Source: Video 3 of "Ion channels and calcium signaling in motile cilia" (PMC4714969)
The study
The authors patch clamp and image the motile cilia of cultured mouse brain ependymal cells, to examine the cilia as a calcium signalling compartment and how they relate to the cell body.

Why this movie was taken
It tests calcium exchange between cell body and cilia. A primary ependymal cell, grown on a membrane insert, is imaged from the side by confocal microscopy. An adenovirus supplies a cilia-targeted sensor, mSSTR3-mCherry-GCaMP6s; the cell is also loaded with the calcium dye Oregon Green 488 BAPTA-1 (to show the cytoplasm) and caged calcium (NP-EGTA). GCaMP6s and the dye both get brighter when calcium rises. Sodium metavanadate (100 µM) was used to inhibit cilia movement. Single panel, fluorescence in pseudocolour. The white circle marks the approximate uncaging spot, in the cytoplasm at the cilia base; a 405 nm laser pulse is given at 1.016 s for 200 ms. Frames are 0.254 s apart, for about 10 s, with a printed clock. Scale bar 5 µm.

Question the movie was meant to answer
After calcium is released at the marked spot, where does the calcium signal change, if anywhere, and with what timing in the cytoplasm and the cilia?

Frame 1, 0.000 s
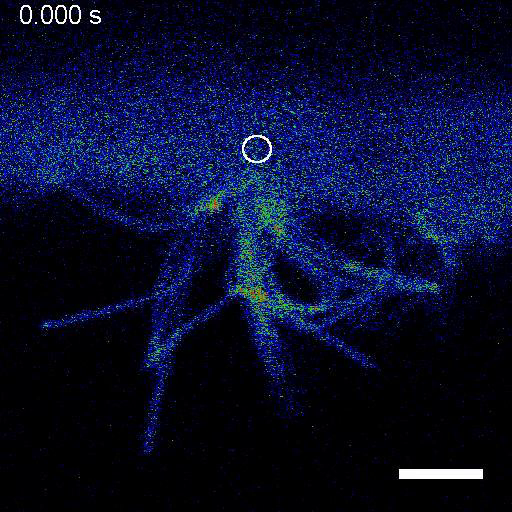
This ependymal cell carries a tuft of motile cilia on its apical surface. In the brain ventricles, such cells beat their cilia, driven by axonemal dynein, to move cerebrospinal fluid. Each cilium is a thin compartment whose membrane is continuous with the cell's, and its lumen opens to the cytoplasm only through the narrow base, past the transition zone. Calcium could therefore enter a cilium through channels in its own membrane or from the cell body below. The experiment isolates the second route: light will free calcium from NP-EGTA in the cytoplasm just beneath the tuft, and any delay from base to tip would show how readily it passes into the cilia.

The cell is now at rest, about a second before the pulse. Oregon Green BAPTA-1 gives a low, diffuse cytoplasmic signal with no hotspot at the uncaging site, and the GCaMP6s-labelled cilia, some reaching over 10 µm from the surface, are mostly dim to their tips. The brighter patches lie where cilia bundle or cross, so they probably reflect more sensor rather than higher calcium. Because the two compartments carry different indicators, each must be judged against its own baseline. Vanadate, which blocks dynein's ATPase, should keep the cilia still enough for that; one frame cannot confirm it.

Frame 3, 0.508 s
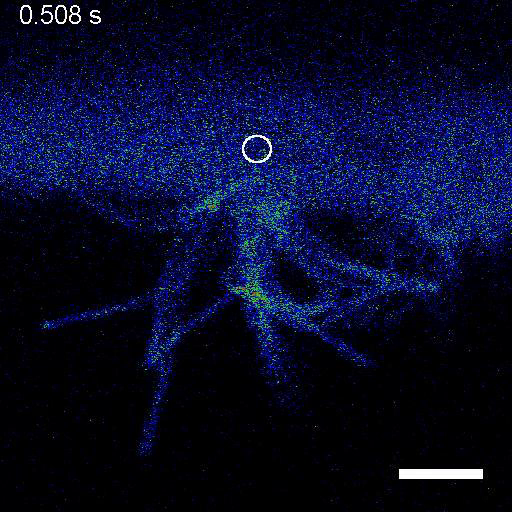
The cell is still at rest, half a second before the pulse, and neither compartment shows a calcium rise. The cytoplasm at the uncaging site stays as dim as its surroundings, so NP-EGTA is holding its calcium under the imaging light, with no sign of premature release. No spontaneous wave enters the cilia either.

The ciliary GCaMP6s signal has nevertheless lost about a fifth of its brightness since the first frame, along the whole length of the cilia, while the cytoplasmic dye has lost only about a tenth. Bleaching or light-driven dimming of the small, slowly replaced ciliary pool of sensor probably explains this, though a fall in ciliary calcium cannot be excluded. Either way, the baseline is drifting downward, so drift of this kind would not mimic a later rise, but it makes the size of any later rise depend on which moment is taken as rest.

The cilia keep nearly the same positions and remain continuous lines, with tips moving well under a micron. Ependymal cilia normally beat many times per second, which would smear or break them up in a scanned image, so this supports effective dynein inhibition by vanadate.

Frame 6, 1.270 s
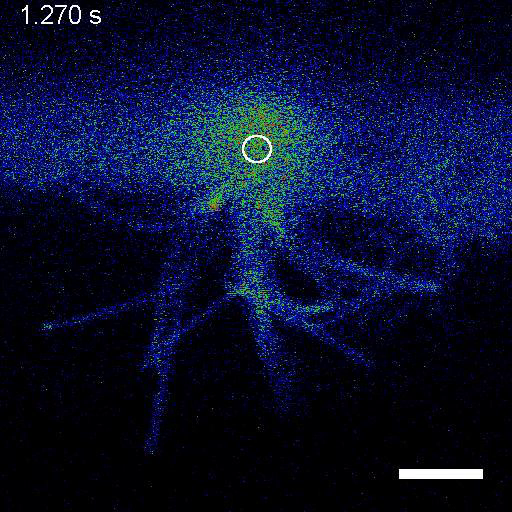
The ultraviolet pulse has broken down NP-EGTA, and the freed calcium is spreading through the cytoplasm at the cilia base. The cytoplasm was still at baseline at 1.016 s; by now the Oregon Green BAPTA-1 signal has jumped in a cloud reaching about 4-5 µm from the uncaging site and fading outward. Buffered calcium diffusing at roughly 20 µm²/s would cover about that distance in a quarter second, so diffusion probably suffices, although the beam's own spread may have uncaged some calcium outside the circle. The more distant cytoplasm stays near rest, so there is no sign yet of a regenerative wave.

The ciliary response is so far confined to the bases nearest the cloud. GCaMP6s brightens there, but blur from cytoplasmic dye could contribute. The mid-shafts and tips remain at baseline, with no sign of calcium entering along their length. Part of this lag may be GCaMP6s itself, which responds more slowly than the dye.

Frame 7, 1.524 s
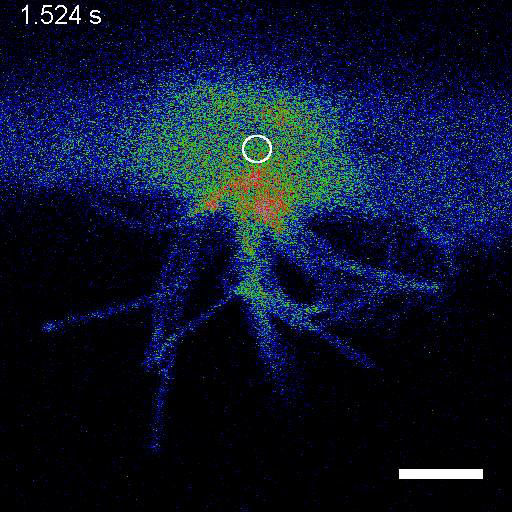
Calcium is evening out through the cytoplasm while its signal builds at the cilia bases. The Oregon Green BAPTA-1 cloud has widened to roughly 7 µm on one side and 5-6 µm on the other, and the uncaging spot no longer stands out within it, as expected when a brief release disperses by diffusion. The two fronts differ: on the shorter side the signal stops abruptly along a strip of cytoplasm that was already dim at rest, probably this cell's border, whereas on the longer side it tails off gradually, as a front still in motion would.

The brightest signal now lies 2-4 µm from the spot, where the cilia meet the apical surface. The bases have more than doubled from rest and outshine the cytoplasm around them, so dye blur alone cannot explain their rise. GCaMP6s there is probably responding to calcium arriving from below, more slowly but with a larger fluorescence change than the dye, so this need not mean that calcium is highest there.

The central bundle brightens by about half at 2-3 µm and by a third at about 4 µm, with at most a slight rise at the crossing farther out; the distal shafts and tips remain near baseline. This base-first order favours entry from the cell body.

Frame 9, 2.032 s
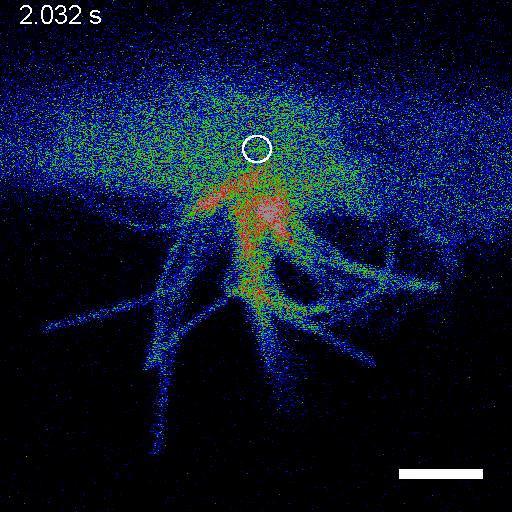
Calcium is now moving up the ciliary shafts while the cytoplasm relaxes. In the central bundle, GCaMP6s stands at about 2.6 times its resting level at the base, 2.4 times 3 µm out and 1.6 times at the crossing about 5 µm beyond the bases, and cilia on both flanks brighten along their mid-shafts. The most distant tips have just begun to respond, up by roughly 30-50%. This graded, outward advance fits diffusion at a few tens of µm²/s read by a high-affinity sensor, so no propagated ciliary signal is needed, although the slow binding of GCaMP6s blurs the timing.

Oregon Green BAPTA-1 meanwhile dims around the uncaging site as calcium spreads and is probably buffered or pumped away. The signal now reaches about 12 µm to one side and ends there, while on the other side its edge still lies 5-6 µm out, where it stood half a second ago. The released calcium therefore seems to have filled one cell about 18 µm long, opened nearer one end. Ependymal cells contact each other through connexin43-containing gap junctions (PMC10957231), but the cytoplasm past the near border brightens by less than a fifth, which scattered light could explain, and that past the far end hardly changes.

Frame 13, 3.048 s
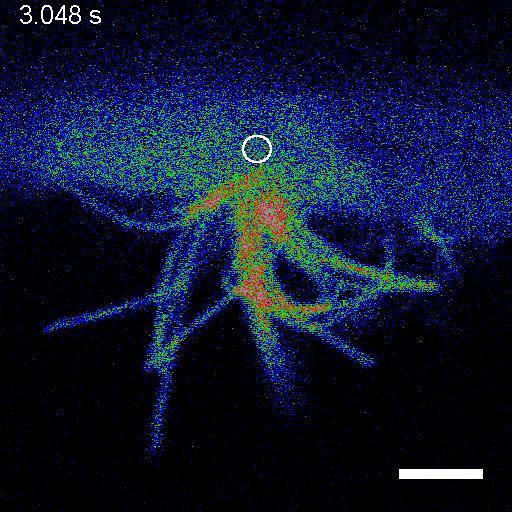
Calcium keeps moving outward along the cilia while the cytoplasm around the release site recovers, so the two compartments are now changing in opposite directions. Oregon Green BAPTA-1 fades at the uncaging site but holds in the far end of the cell, leaving the whole cytoplasm at a similar 1.6-1.8 times rest: calcium has largely evened out inside this cell. Its far edge has not moved past about 12-13 µm in the last second, so that edge is probably the other cell border.

The GCaMP6s signal at the cilia bases has levelled off and begun to ease, but it climbs at the crossing, now about as bright as the bases, and along one flanking bundle to its tips about 10 µm out. Cytoplasmic blur cannot explain a rise in distal cilia while the dye dims.

The longest cilia are still faint toward their tips, yet they too have about doubled from their own dim baseline, so calcium signal has travelled their full length within two seconds of the pulse. Diffusion still suffices for this gradual base-to-tip advance. Short cilia about 10 µm to the side respond later and less, by about 30%; the cytoplasm beside them changes by only 10-20%, so they may belong to the neighbouring cell or be rooted closer to the release site than they look.

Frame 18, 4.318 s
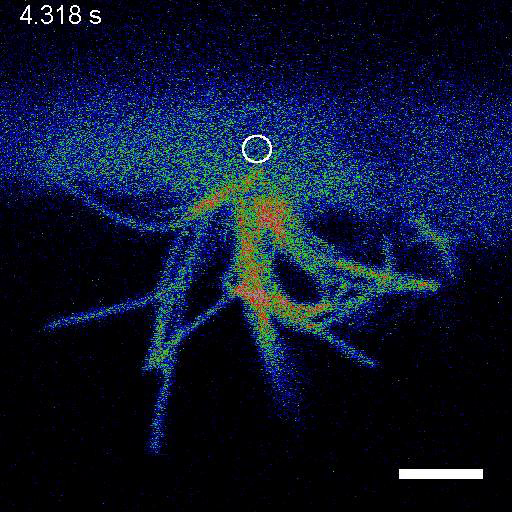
The cilia are filling evenly along their length while the source below runs down. Oregon Green BAPTA-1 now fades across the whole cell, to about 1.5 times rest, as pumps and buffers probably clear what remains. The bases dim, whereas GCaMP6s at the crossing about 5 µm out holds, leaving it at least as bright as they are. The flanking bundle stays bright to its tips.

The farthest segments still gain: the distal end of the central bundle and the longest cilia now stand at roughly 2.2-2.6 times their own resting level, as large a proportional rise as at the bases. They look faint because little sensor signal was there to begin with, not because they respond less. Late filling is what diffusion into a closed-ended tube predicts, and the even final rise argues against strong calcium extrusion along the shaft on this time scale. In pancreatic β-cells, by contrast, primary cilia stay largely isolated from cytosolic calcium by efficient extrusion (PMC9813980).

With the cytoplasm falling, calcium near the bases may begin to drain back into the cell or be pumped out across the ciliary membrane; the frames cannot separate these.

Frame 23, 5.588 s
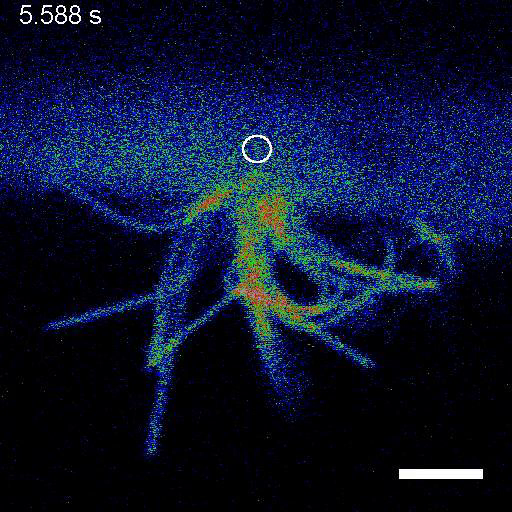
The cell is now in slow recovery, with the cytoplasm still losing calcium while the cilia keep most of their signal. Oregon Green BAPTA-1 dims a little further around the release site, and the step at the near border softens. That softening comes mainly from the bright side falling, so it is not evidence for calcium crossing into a neighbour.

GCaMP6s declines gently at the bases and, by a little less, along the flanking bundle and at the crossing about 5 µm out. The farthest tips show no clear further gain, so outward filling has probably almost stopped as the gradient from the cell body weakens. With the shafts no longer filling, return to the cytoplasm and extrusion across the ciliary membrane could both shape this decay. Slow sensor release can account for only part of it: purified GCaMP6s loses calcium with a half-time of about 0.8 s at 20 °C (PMC5138832), faster than the signal falls here, so calcium in the cilia probably stays raised. No second rise appears in any cilium, which argues against a regenerative ciliary response.

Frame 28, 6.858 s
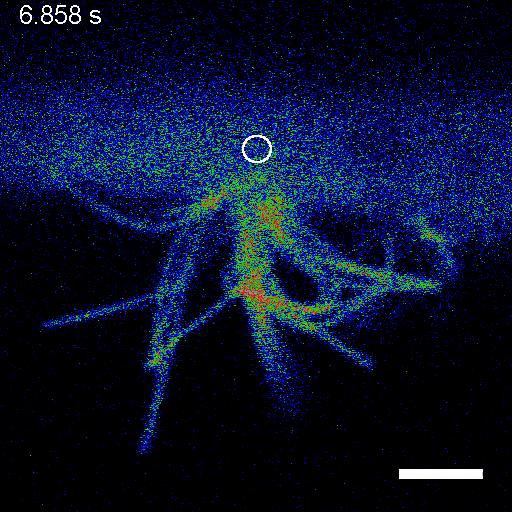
The cell continues its slow recovery, with ciliary calcium signal falling fastest near the cell body. Oregon Green BAPTA-1 changes little around the release site, so the cytoplasm is probably in the slow tail of clearance. GCaMP6s at the bases gives up about a fifth of its remaining rise, against about a tenth along the flanking bundle, at the crossing about 5 µm out and toward the tips of the longest cilia. The crossing is now the brightest part of the tuft.

This uneven decline is hard to explain by uniform bleaching alone. Drainage from the bases into the recovering cell body would fit, but the flanking bundle and the tips fade too, so extrusion across the ciliary membrane may contribute. Overlapping cilia and the high affinity of GCaMP6s, which keeps it bright at modest calcium, still limit any estimate of the true calcium decay.

One long cilium's tip shifts sideways by about half a micron without beating, probably passive drift, so dynein inhibition still appears effective.

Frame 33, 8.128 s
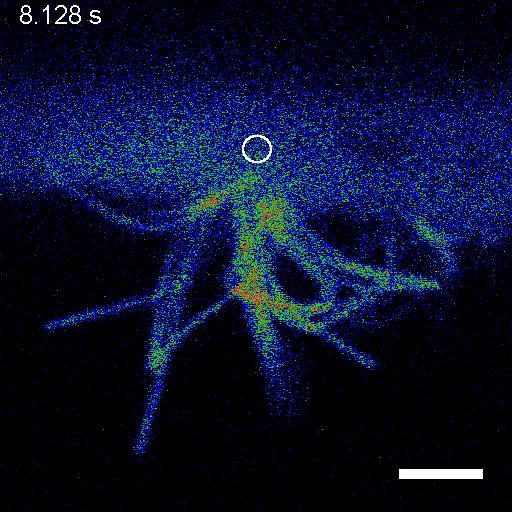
The cell stays in the slow tail of recovery, and the decline in ciliary calcium signal is now clearest in the mid-shafts. GCaMP6s at the crossing about 5 µm out, which had slipped only a little before, loses about a quarter of its remaining rise, and the flanking bundle loses somewhat less. The longest cilia change little toward their tips. Oregon Green BAPTA-1 in the cytoplasm falls only slightly, by an amount close to the noise.

Fading at the crossing after the bases fits calcium draining back toward the cell body, the reverse of how it entered. Extrusion across the ciliary membrane and some bleaching could produce the same drop, so the route of loss remains open. Seven seconds after the pulse, no cilium shows a second rise. One brief cytoplasmic release has therefore produced a single ciliary signal that outlasts the cytoplasmic peak. GCaMP6s responds steeply at low calcium, so it probably exaggerates how much calcium remains, but it lets go of calcium too fast to hold the signal up by itself for this long.

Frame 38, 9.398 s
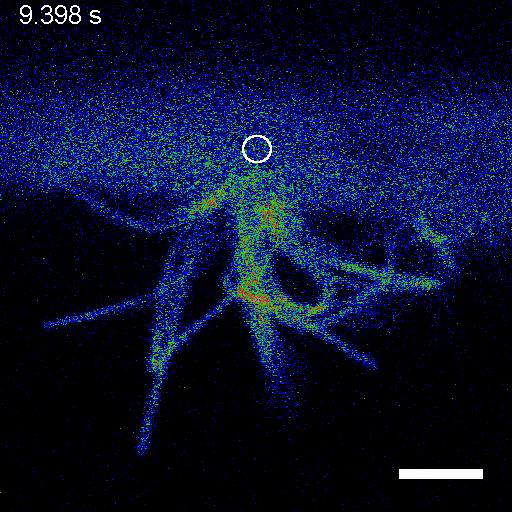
The cilia are still giving up calcium signal, slowly, while the cytoplasm has almost stopped changing. Oregon Green BAPTA-1 around the release site sits at about 1.3 times its pre-pulse level and falls by no more than the frame-to-frame noise. GCaMP6s dims at the bases, along the central bundle and at the crossing about 5 µm out, and now also toward the tips of the longest cilia, which had changed least until now; the flanking tips lose little. Eight seconds after the pulse, the tuft remains roughly 1.5-2 times as bright as just before it, so calcium in the cilia has probably not returned to rest.

Over the record so far, the cytoplasm responded first, then the ciliary bases, then the shafts, and the distal segments last. Half of the rise was reached at about 1.4 s at the bases, 1.95 s at the crossing and 2.2-2.6 s at the tips. The tips came late but not weak, since they rose in about the same proportion as the rest. That order supports calcium passing from the cell body through the ciliary base by diffusion, with no barrier at the transition zone that blocks it. Channels in the ciliary membrane could still contribute, and traffic from cilium to cell body was not directly tested here.

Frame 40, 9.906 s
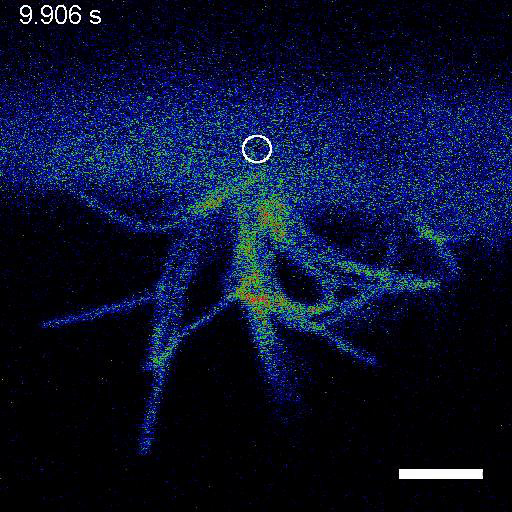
The cell remains in slow recovery, with no clear change in either compartment over the last half second. Oregon Green BAPTA-1 stays at about 1.3 times its pre-pulse level throughout the responding cell, and small dips in GCaMP6s at the bases and at the crossing about 5 µm out are within the noise. The crossing stays among the brightest parts of the tuft, and the longest cilia remain nearly twice as bright toward their tips as just before the pulse. No cilium shows a second rise almost nine seconds after the pulse, which adds to the case against a regenerative response.

The recording stops without a return to rest. Slow clearance of the last of the released calcium probably sustains this tail in both compartments: the cytoplasm, still slightly raised, gives calcium in the cilia no steep gradient to drain down. The cilia shift only a few tenths of a micron without beating, so dynein still appears to be inhibited.

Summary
Ependymal cilia open to the cytoplasm through narrow bases, and this cell let calcium signal pass from its body into them, out to the tips. At rest (0.000-1.016 s), both compartments were quiet; the ciliary signal faded by about a quarter and the cytoplasm by about a tenth. By 1.270 s, uncaging had raised Oregon Green BAPTA-1 in a cloud 4-5 µm around the spot, with GCaMP6s brightening only at nearby ciliary bases. By 1.524 s, the cloud had widened and the bases had more than doubled. By 2.032 s, the rise was clear at the crossing about 5 µm out and starting at the tips, while the cytoplasm at the spot was dimming. From 3.048 to 4.318 s, the cilia filled to a similar two- to nearly threefold rise along their whole length, the longest ones included. The bases then declined first, the crossing and tips later. At 9.906 s, the cytoplasm was about 1.3 times, and most cilia about 1.5-2 times, their level just before the pulse. This order fits diffusion in at a few tens of µm²/s, then probably drainage and extrusion. The cilia did not beat, consistent with dynein inhibition.

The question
The signal changes in both compartments, cytoplasm first. The cytoplasm rises by 1.270 s and peaks at the spot by 1.524 s. Half of the ciliary rise is reached at about 1.4 s at the bases, 1.95 s at 5 µm, 2.2-2.4 s at 10-12 µm and up to 2.6 s in the longest tips. The distal cilia brighten while the cytoplasm fades, so dye blur cannot explain their rise. The movie answers the question clearly for the order of the response, and partly for true calcium timing and size: the two sensors differ in speed and affinity, some dye may enter cilia, cilia overlap, and the ciliary baseline was falling. It supports passage from cell body to cilia, as proposed for other epithelial cilia but unlike β-cell primary cilia, which extrude calcium efficiently (PMC9813980). One cell without channel block or a no-cage control cannot exclude some entry across the ciliary membrane. The reverse direction was not tested.

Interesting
1. The cytoplasmic signal filled about 12 µm to one side and 5-6 µm to the other, then both edges stayed put (2.032 s onward) with little or no rise beyond them. The spot probably lay off-centre in a single cell about 18 µm long, and gap junctions passed too little calcium to see. The fixed edges are fairly certain, the cell borders are inferred. A membrane marker and a gap-junction blocker would test it.

2. Short cilia about 10 µm to the near-border side rose late (half-rise about 2.9 s) and only about 1.5-fold, against at least twofold elsewhere. They may belong to the neighbouring cell and report a trace of calcium that crossed, or root nearer the release site than they look. Confidence is moderate for the delay, low for the cause. Volume imaging with basal body and border markers would distinguish these.

3. Calcium signal outlasted the pulse by almost nine seconds. Purified GCaMP6s releases calcium with a half-time of about 0.8 s at 20 °C (PMC5138832), and the dye stayed raised too, so slow sensor release is not enough. Vanadate also inhibits P-type ATPases, including PMCA and SERCA calcium pumps, so it may slow clearance here. The tail is clear, but this cause is a guess. Repeating the pulse with a dynein inhibitor that spares these pumps, and with a lower-affinity sensor, would test it.

